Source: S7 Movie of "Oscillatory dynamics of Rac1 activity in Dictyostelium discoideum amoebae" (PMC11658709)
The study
The authors film fluorescent probes for the active, GTP-bound form of the small GTPase Rac1 and for its effector DGAP1 (an IQGAP-related protein) in living amoebae, and compare the recordings with a reaction-diffusion model.

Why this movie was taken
It is part of the basic description of cells carrying both probes. It shows an unstimulated vegetative AX2 cell expressing DPAKa(GBD)-DYFP, which binds Rac1-GTP, and mRFP-DGAP1. The same cell is shown twice: top, magenta, and bottom, green. From the order in the matching figure, the top should be active Rac1 and the bottom DGAP1; the movie itself carries no channel labels. Each frame is a single confocal section about 1 µm thick. The printed clock runs from 0 to 368 s over 93 frames, about 4 s apart. There is no scale bar in the frames; the average cell perimeter in the study is about 40 µm.

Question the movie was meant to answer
How are active Rac1 and DGAP1 distributed along the cell membrane over time, and how do the two distributions relate to each other?

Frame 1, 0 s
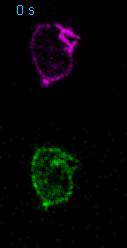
A Dictyostelium amoeba moves and feeds by remodelling the actin cortex under its membrane, and Rac1 is one of the switches that control this. GEFs load Rac1 with GTP and GAPs turn it off. In other work, Rac1-GTP drives actin assembly through SCAR/WAVE in protrusions, but it also binds DGAP1, which joins cortexillins in a complex at the flanks and rear (PMC8305917). DGAP1 also restrains actin polymerisation and myosin II accumulation (PMC13299636), so it marks a quiet cortex rather than a contracting one. One GTPase therefore serves opposing tasks, and the movie asks how the cell, with no external cue, arranges the two partners over time.

The cell is already polarised. Active Rac1 (assuming the top image is the DPAKa probe) is concentrated in a folded protrusion whose two arms surround a dark, fluid-filled space, probably a macropinocytic cup or a ruffle cut in section. The rest of the membrane carries a thinner, weaker rim. DGAP1 lines most of the remaining cortex, clearly so on the side facing away from the cup, but it is not excluded from the fold: it marks the inner arm and gathers in a patch near the cup base. The two partners are therefore not yet clearly separated. Both probes brighten at a small knob away from the cup, perhaps a retracting tail, where bunched membrane could raise both signals without extra Rac1 activation. Direction of movement cannot be judged from one frame.

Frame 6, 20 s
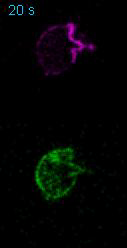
The cell sharpens its polarity: active Rac1 becomes confined to one front domain while DGAP1 holds the opposite cortex. The DPAKa probe fades along the flanks and rear over about 20 s but stays bright at the front, ending quite abruptly at its lower edge. Bleaching alone would not spare the front. Probably GEFs keep loading Rac1 there while a limited pool of Rac1 or probe drains from elsewhere; DGAP1 could also mask Rac1-GTP from the probe at the rear.

The fold's outer arm disappears within 4 s without a labelled vesicle appearing inside, so it opened, collapsed or left the section. A spike then grows from the front, while the rear edge advances modestly, suggesting movement in that direction. DGAP1 lines the rear as a continuous arc but remains weakly present in the spike and upper front corner, so exclusion is incomplete.

The knob briefly bears a thin process, then shrinks, supporting a retracting tail or filopodium.

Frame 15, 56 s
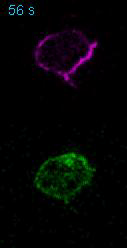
The cell switches from one active Rac1 domain to two at opposite poles. The old front stays active while its spike shortens and the edge smooths. From about 32 s active Rac1 returns to the former rear, first at a small knob, then as an arc by 40-48 s, and the cell elongates between the two domains. This recovery rules out bleaching as the main cause of the earlier fade; probably GEFs and actin reactivate Rac1 locally at the second pole. "Rear" was therefore only a provisional label.

From 44 s the front domain gives up its upper corner but stays strong toward the lower corner, where a thin process, probably a filopodium, now projects. DGAP1 becomes strongest on the upper cortex, including that vacated corner. At the former rear it drops early, to roughly half its 20 s level by 32 s, just as Rac1-GTP first returns, and a weaker line persists there at 48 s. DGAP1 loss is therefore prompt but incomplete, and DGAP1 does not fully mask Rac1-GTP.

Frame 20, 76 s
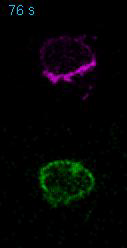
The cell resolves its two-domain state: the second pole loses active Rac1 and the surviving front shifts around the perimeter. The second arc fades by about 64-68 s, while the old front gives up its upper spike and extends along the lower edge. From 64 s, knobs form at its advancing end and become a ruffled protrusion by 76 s. Rac1 is probably activated ahead and switched off behind, so the domain can travel without its molecules moving together; competition for limited Rac1 or activators could explain why one domain wins.

DGAP1 strengthens along the losing pole and lines the vacated corner, a roughly complementary shift. It is diffuse in the new lower protrusion, perhaps mostly cytoplasmic there, but still lines part of the Rac1-rich edge, so exclusion remains partial.

The filopodium-like process beyond the lower edge now appears as detached fragments with faint signal from both probes, probably one process crossing the section or membrane left behind.

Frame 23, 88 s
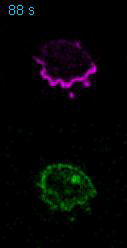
The cell moves toward its Rac1-rich lower side while the front keeps turning around the perimeter. The active edge advances and the DGAP1-lined upper cortex follows, carrying the cell about 1 µm in 12 s. The rear is therefore keeping pace, probably through cortical tension and contraction.

Active Rac1 spreads up the neighbouring flank from about 84 s, ending in a thin process by 88 s, and the front folds into several small lobes. The flank moves outward as Rac1-GTP rises, so activation and protrusion begin together here. This pattern suggests local Rac1 activation driving actin at multiple sites within one broad domain. The spot beyond the edge comes to lie against the advancing front, while another appears farther out; these are probably filopodia or ruffles crossing the section.

DGAP1 falls along this flank while Rac1-GTP climbs and is already low there by 84 s, so the exchange takes only seconds; the cortex just above keeps a strong DGAP1 line. DGAP1 remains patchy along the lobed front. The bright DGAP1 patch that lay near the rear cortex moves inward without a matching Rac1 signal, perhaps an organelle-associated pool or an mRFP aggregate.

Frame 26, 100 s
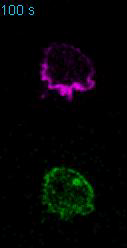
The cell keeps a single front on the lower side but concentrates its protrusive activity into a few lobes. By 92 s the central Rac1-rich lobe reaches the position of the isolated spot, supporting the idea that the spot was a process crossing the section; a narrow spike still projects there at 100 s. At one corner, a knob enlarges into a ring around a dark centre by 96 s, then loses its closed outline. This could be a small cup or a lobe widening through the section; no labelled vesicle moves inward, so uptake is not shown.

Active Rac1 fades from the flank just above that corner, and DGAP1 lines the vacated membrane strongly by 100 s, probably because falling Rac1 activity lets cortical complexes re-form. On the opposite flank, the thin process is lost and DGAP1 becomes weaker and patchier where Rac1-GTP persists. Some DGAP1 still outlines the corner lobe, so separation remains partial. The rear continues to follow the front, and the internal DGAP1 patch persists.

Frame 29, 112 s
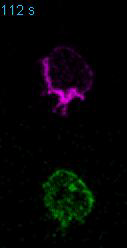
The cell turns its active Rac1 domain further around the perimeter, in the same sense as before (clockwise as displayed): it climbs the Rac1-rich flank while retreating from the opposite corner. The front's centre now lies about half a turn from where it began at 0 s. The climb happens mostly by 108 s and ends abruptly near the shoulder, whereas the corner lobe dims from 104 s and has collapsed by 112 s. No labelled vesicle moves inward, which weakens the cup interpretation. Gain at the leading end and loss at the trailing end fit a travelling wave of local activation and inactivation better than sliding of a fixed patch.

The newly active flank straightens but does not push outward, so Rac1-GTP there is not yet matched by visible protrusion; actin growth may lag or be checked by cortical tension. The central lobe does extend, narrowing into a stalk that carries two thin processes, probably filopodia.

DGAP1 forms its strongest continuous line along the flank above the lost corner and becomes weak and broken where Rac1-GTP spread. Its signal inside the central lobe is diffuse, so much of it is probably cytoplasmic. The rear follows only slightly.

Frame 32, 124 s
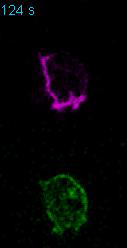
The cell now spreads its front over two protruding regions joined by one continuous active Rac1 domain. At the shoulder, where Rac1-GTP had climbed without visible protrusion, a knob pushes outward and has forked by 120 s; a thin spike and a short branch remain at 124 s. This supports a lag between Rac1 activation and actin-driven protrusion. The flank between the knob and the lower front stays slightly concave, so active Rac1 alone does not predict outward movement; cortical tension or uneven SCAR/WAVE activity may restrain it.

The stalk's remaining process is lost from the section after 116 s, while the cell body fills in beside it and the lower front broadens into two blunt lobes.

Rac1-GTP fades further along the rear, where DGAP1 keeps a smooth, continuous arc and the membrane moves inward, consistent with a contracting cortex. DGAP1 is weak on the upper active flank but lines its lower part and enters the knob and lobes, so the separation remains graded. The internal DGAP1 patch fades at 116 s and returns, probably by moving through the section.

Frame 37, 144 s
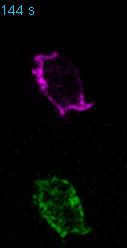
The cell splits its broad front into two competing domains, much as it did near 56 s. Rac1-GTP drops out of the flank between the shoulder and lower front: a gap opens by 132 s and is almost dark at 136-140 s. DGAP1 lines this stretch strongly by 140 s, consistent with cortical complexes forming where Rac1 activity falls, and the membrane there straightens. By 144 s a thin Rac1-GTP line returns while DGAP1 remains, again showing overlap during exchange.

The upper domain, earlier active without much advance, now pushes outward, growing small knobs from 136 s and extending active Rac1 over the top. DGAP1 there becomes patchy. The lower front reorganises into two points with a concave edge between them; one stretches into a sharp corner projection, and Rac1-GTP starts up the adjoining flank from 140 s. No labelled vesicle enters at the concavity.

The former rear moves inward as the cell elongates between the domains, probably through opposing protrusion and cortical tension. The internal DGAP1 patch now lies against that cortex.

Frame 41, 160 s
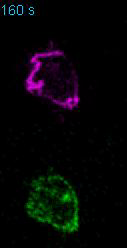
The cell resolves its two-domain state again, this time in favour of the upper domain, which lies ahead in the front's clockwise circuit; the trailing lower domain is the one lost. The Rac1-rich flank pushes outward, most clearly at 148-152 s, while active Rac1 extends along the top, where a thin process, probably a filopodium, rises by 156 s. The cell's travel turns with it. Meanwhile the lower front withdraws: its corner projection shortens at 148 s and rounds off by 152 s, and a brief process at the second point is gone by 156 s.

DGAP1 becomes a strong, continuous line along the rear flank and gathers at the withdrawn corner as this membrane draws in to form a new tail, probably under cortical tension. Rac1-GTP persists there and looks clumped at 160 s; as with the first knob, bunched membrane may raise both signals.

From 152 s a Rac1-rich band extends inward from the new front without an equally distinct DGAP1 band. It is probably an infolding ruffle or macropinocytic cup cut obliquely, but no closed vesicle is seen. The internal DGAP1 patch separates from the rear cortex, so it is probably not anchored there.

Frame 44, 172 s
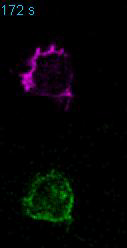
The cell consolidates the upper and side front and draws in its tail, so it travels as a polarised unit. The Rac1-rich side edge advances while the DGAP1-lined flank opposite moves in by a similar amount, and the lower edge lifts and straightens. The tail corner shrinks to a small point, consistent with cortical contraction.

Active Rac1 breaks the smooth top into three knobs by 172 s, probably separate sites of actin assembly within one domain. The inward band shortens from 168 s and gives way to a compact, outward-pointing lobe. With no vesicle left inside, a ruffle or a cup that failed to close is more likely than uptake.

Rac1-GTP fades along most of the lower edge, where DGAP1 forms a continuous line by 172 s; both remain at the tail, and DGAP1 still thinly outlines the front. A thin process near the tail changes direction between frames, which fits a free filopodium better than an anchored retraction fibre, unless these are different processes. The internal DGAP1 patch dims at 172 s, perhaps leaving the section.

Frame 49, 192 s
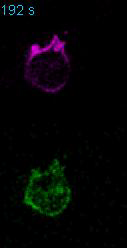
The cell continues its clockwise turn by shutting down the trailing end of the front: the side edge, which led its sideways travel, loses active Rac1 and the top becomes the front. The side lobe collapses by 176 s without leaving a labelled vesicle inside, which favours a ruffle, although a void dark for DGAP1 lies beneath the front at 188-192 s and an unlabelled vacuole cannot be excluded. Rac1-GTP holds on that flank until 184 s, recedes from its lower end at 188 s, then drops sharply by 192 s, probably as GAP activity overtakes GEF loading. DGAP1 strengthens there by 192 s and gathers at the lower corner, consistent with cortical complexes re-forming, while travel turns from sideways to upward.

Of the top knobs, the central and neighbouring ones merge into one lobe, briefly hollow at 188 s, and the other thickens: either two ruffles or the rims of a shallow cup between them.

The tail rounds off, yet weak Rac1-GTP remains along its smooth arc together with DGAP1. Bunched membrane alone now explains this overlap less well. The internal DGAP1 patch persists, so its dimming at 172 s was not a loss.

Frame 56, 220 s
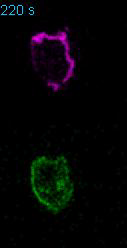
The cell carries its front on in the same clockwise sense, which by about 205 s brings it back to the orientation it had at 0 s: one full circuit in a little over three minutes. Active Rac1 spreads from the top corner down the flank opposite the one that switched off. Rac1-GTP strengthens there by 200 s, ending abruptly halfway down, and nears the lower end by 216-220 s. This fits a spreading wave of local activation, probably self-reinforcing GEF loading, better than sliding of the whole domain, because the top stays active. The flank is straight at first and bulges only slightly from about 212 s, so protrusion lags activation at this site.

DGAP1 falls along this flank by 192-196 s, just as Rac1-GTP begins to rise, and becomes broken and diffuse; it keeps a continuous line on the vacated side, which moves inward as the new rear.

The hollow between the top knobs flattens without a labelled vesicle entering, favouring ruffles or a cup that opened out.

The tail's Rac1-GTP arc fades, then a separate patch appears at the lower tip, faintly at 216 s and clearly at 220 s. DGAP1 is still present there, so this could be fresh local activation or bunched membrane.

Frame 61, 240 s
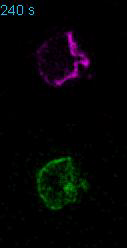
The cell completes its turn: it shuts down the old top front and makes the newly activated flank its only front. Active Rac1 thins along the top at 224 s and is almost gone by 228 s, ending sharply at the upper corner. Such abrupt loss suggests that local inactivation, probably by GAPs, overtakes GEF loading. DGAP1 builds there more slowly, forming a continuous arc by 240 s, consistent with cortical complexes assembling after Rac1 activity falls. The DGAP1-lined side opposite the front moves inward as the new rear.

The active flank now protrudes. Two projections appear by 224 s; the lower shortens, while the middle one lengthens and by 236-240 s broadens into a Rac1-outlined lobe. Its interior opens to the cell body and holds diffuse DGAP1, favouring a cytoplasm-filled pseudopod over a cup.

The lower-tip patch joins this front by 236 s, which favours fresh Rac1 activation over bunched membrane, although DGAP1 still overlaps it.

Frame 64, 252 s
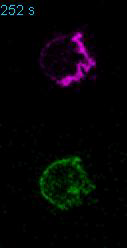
The cell pauses its turning and travels toward one front, moving about 1 µm in 12 s. The whole Rac1-rich side advances, and the DGAP1-lined arc opposite follows by a smaller distance while becoming smooth and round, as expected of a rear cortex under tension. Rac1-GTP fades further along the lower rear but strengthens and thickens at the lower tip by 252 s. DGAP1 at that tip is already low by 244 s, before Rac1-GTP peaks there, so DGAP1 does not need strong Rac1 activation to leave.

The pseudopod sharpens by 248 s, then its upper side merges into a straighter edge running to the top corner, where a Rac1-rich knob has grown. Actin assembly probably fills in the flank beside the pseudopod, turning a narrow protrusion into a broader front. A notch remains below, with no vesicle entering. DGAP1 still thinly outlines the pseudopod and enters the knob, so separation is incomplete even while the cell holds one direction.

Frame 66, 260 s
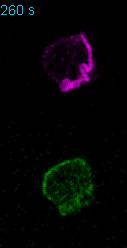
The cell keeps its single front but shifts protrusion toward the lower tip, while the upper flank smooths into an even edge. That flank bows outward as a thin, continuous Rac1-GTP line, and the top-corner knob shrinks to a point by 260 s as DGAP1 lines the corner beneath it, perhaps the first sign of this end switching off.

The lower tip grows into a blunt lobe with Rac1-GTP signal across its width. It is probably a ruffle or thin lobe whose membrane lies partly within the section; DGAP1 also fills it by 260 s, so local separation is weak.

The notch below the pseudopod narrows into a small Rac1-outlined ring by 256 s, which stays joined to the front at 260 s. This could be a macropinocytic cup closing or two ruffles meeting; it has not moved inward, so uptake remains unproven.

The DGAP1-lined rear moves inward, still following the front. The internal DGAP1 patch is no longer distinct, probably having left the section.

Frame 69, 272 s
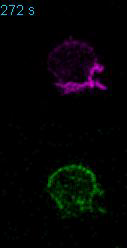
The cell switches off the upper flank of its front and confines active Rac1 to the lower side and a two-armed fold at one end of it. Rac1-GTP thins at the top corner and along this flank by 264 s and is nearly gone by 268 s, ending sharply at the fold. Such a fast loss beside a persistently active region fits local GAP activity better than general probe depletion. DGAP1 already traces the flank at 264 s and forms a strong continuous arc by 272 s, again overlapping before it replaces Rac1-GTP. The vacated membrane rounds and draws inward, consistent with a contracting cortex.

The small ring opens outward: by 268 s two arms flank a dark space, and by 272 s they flare apart. An isolated spot beyond the edge at 264 s meets the upper arm by 268 s, so it was probably part of that arm crossing the section. This could be an open macropinocytic cup or paired ruffles; the earlier ring was not completed uptake. DGAP1 also marks both arms. The lower lobe spreads into a broad, Rac1-rich edge.

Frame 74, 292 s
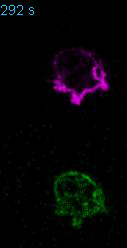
The cell brings its two-armed fold against its flank, making this the strongest candidate so far for macropinocytic uptake. The upper arm draws in and condenses into a bright Rac1-rich knob by 280-284 s, swells into an oval by 288 s, and by 292 s shows a Rac1-GTP ring around a dark centre, with DGAP1 along it too. This fits a cup closing around fluid, with Rac1 keeping actin assembled in its walls. The ring still joins the front edge, so a fold cut in section remains possible; inward movement and loss of Rac1-GTP would support uptake.

Meanwhile the lower front breaks into separate protrusions. A central bump sharpens into a point by 284 s and thickens into a lobe by 292 s, while the far corner gains its own lobe and the edge between stays concave, suggesting uneven actin assembly within one active domain. DGAP1 enters the central lobe, but keeps its continuous arc at the rear, which follows the advancing front.

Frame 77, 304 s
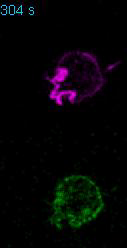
The cell turns its front quickly in the same clockwise sense, dropping active Rac1 from the trailing flank that carried the ring and concentrating it at the opposite corner. Rac1-GTP there dims by 296 s, survives in ragged remnants at 300 s, and by 304 s is only a thin rim. The ring fades in place without moving inward. Because the whole neighbouring edge fades too, its loss of Rac1-GTP no longer argues specifically for uptake; a collapsed ruffle or failed cup is more likely. DGAP1 forms a continuous line along this flank by 300-304 s, consistent with cortical complexes re-forming. A streak beyond it is probably a filopodium or retraction fibre crossing the section.

At the active corner, a thin process appears by 296 s and the lobes grow. The central lobe joins a two-pronged fold around a gap dark in both channels, probably an open cup or paired ruffles. Just above it, a compact Rac1-rich mass forms by 304 s, perhaps folded membrane or a cup wall cut obliquely. DGAP1 is also enriched there, so the partners overlap within the front, and their separation is among the weakest of the movie so far.

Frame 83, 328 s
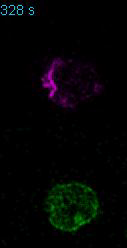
The cell probably completes macropinocytic uptake here, the best evidence so far, and then narrows its front to one flank. The compact Rac1-rich mass opens into a ring by 308 s, so it was more likely a cup or closing vesicle than simply folded membrane. By 312 s the Rac1-GTP ring is gone while the neighbouring front stays active, and a small DGAP1 ring remains just inside the edge until about 320 s. This fits a sealed vesicle losing Rac1-GTP before DGAP1, though little inward travel is seen and a fold leaving the section remains possible.

The two-pronged fold flattens by 308-312 s; its inner arm fades by 320 s without leaving a vesicle.

Active Rac1 meanwhile extends up the flank, raising a spike by 320 s, then drops from the lower corner by 328 s. DGAP1 forms a smooth line at that corner and becomes patchy along the remaining front, consistent with local exchange as the cell rounds. The general Rac1 dimming may partly be bleaching. The internal DGAP1 patch is distinct again.

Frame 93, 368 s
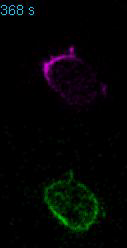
The cell carries its front clockwise once more, from the flank to the upper corner and top, ending as a smooth, elongated, polarised cell most of the way through a second circuit. Active Rac1 starts over the top by 336 s. On the flank, ragged ruffles condense into a pointed process by 340-348 s while the lower end goes dark; by 356 s the process has gone. Local activation ahead and inactivation behind again explain this best. The front remains bright, so bleaching probably contributed little to the earlier dimming. Small projections at the corner by 360 s and a top spike at 368 s suggest renewed actin assembly, though the cell hardly travels now; no vesicle enters.

DGAP1 doubles on the vacated flank between 352 and 356 s, the same step in which Rac1-GTP drops there, and this membrane draws inward. Yet DGAP1 also thinly lines much of the Rac1-rich corner and enters both processes. Throughout the movie, the partners favour opposite domains that circle the cell together in one direction, about 1.8 turns in 368 s; their separation is graded, but DGAP1 shows no general delay behind Rac1. A Rac1-rich spot beyond the rear is probably a retraction fibre or filopodium.

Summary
A Dictyostelium amoeba can polarise without an external cue because Rac1 is switched on and off locally. In other work, Rac1-GTP promotes actin assembly in protrusions and also recruits DGAP1 into cortexillin complexes at the flanks and rear (PMC8305917), where DGAP1 restrains actin polymerisation and myosin II accumulation (PMC13299636). Here, active Rac1 forms a front that circles the cell, always in one sense (clockwise as displayed): about 1.8 turns in 368 s, one turn in roughly 190 s, or about 0.2 µm/s along a 40 µm perimeter. DGAP1 circles with it on the opposite side. The cell's travel turns the same way, so it follows a looping path at about 4 µm/min. The circuit is uneven: a second domain appears at the opposite pole (32-64 s), the front splits again (132-144 s) and the domain ahead wins, and the turn pauses near 240-252 s. The first circuit closes at about 205 s. The leading end of the front gains Rac1-GTP while the trailing end loses it, as in a travelling wave of activation and inactivation. DGAP1 fills vacated membrane, which draws inward; tension or myosin II contraction is a guess, since neither was labelled. Many ruffles and cup-like folds form, but only one gives a good candidate for uptake in this section (304-324 s).

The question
The movie answers the question well for one cell. Active Rac1 and DGAP1 occupy opposite, co-rotating domains: their profiles around the edge are anticorrelated in almost every frame, and only about 4% of the most Rac1-rich membrane is also DGAP1-rich, against 20% expected by chance. Compare 100, 172, 260 and 368 s, where the same relationship appears at different orientations. Separation is graded. It is strongest at 100-136, 196-216 and 336-368 s and weakest at 0 s, in the two-domain phase (48-68 s) and during ruffling at 292-312 s. One cell and under two circuits cannot show how regular the period is, and one section misses the upper and lower membrane. The movie reports no GEF, GAP, actin or myosin, so mechanism stays open. Channel identity rests on the matching figure; the presumed Rac1 probe leading the cell's movement supports it. DPAKa and DGAP1 may also compete for Rac1-GTP, which could exaggerate the separation.

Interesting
1. The rotation keeps one direction through two episodes of splitting. A memory behind the front, such as slowly recovering activator or lingering inhibition, could block reversal and let the domain ahead win. Confidence is high for the motion, low for the cause. Local optogenetic Rac1 activation ahead of or behind the front would test it.

2. DGAP1 does not generally trail Rac1. The two are most strongly anticorrelated at zero lag or with DGAP1 about 4 s ahead, in both halves of the movie, and DGAP1 drops as early as Rac1-GTP rises (28-32 and 72-84 s). Where Rac1-GTP shuts off, DGAP1 starts to rise at once but may take about 12 s to fill in (224-240 s). This suggests mutual exclusion rather than slow turnover. Confidence is moderate, given 4 s sampling and probe competition. Faster imaging and FRAP of DGAP1 would test it.

3. Active Rac1 and protrusion are loosely timed. The flank activated from 200 s bulges only after 212 s, yet on average the edge moves outward with, or some seconds before, the local rise in Rac1-GTP (as at 80-88 s). Rac1-GTP may therefore sustain protrusion as much as start it. Confidence is low, because whole-cell movement contributes and protrusion outside the section is missed. Volumetric imaging with SCAR/WAVE and F-actin markers would test this.

4. A ring at 308 s largely loses Rac1-GTP by 312 s, while a DGAP1 ring stands just inside the edge until about 320 s. A sealed macropinosome may shed the partners in sequence. Confidence is low to moderate. Ax2 cells in other work form about two macropinosomes per minute and quickly lose their coats (PMC7614961), so other uptake was probably missed here. Fluorescent dextran with volumetric imaging would distinguish a vesicle from a fold.

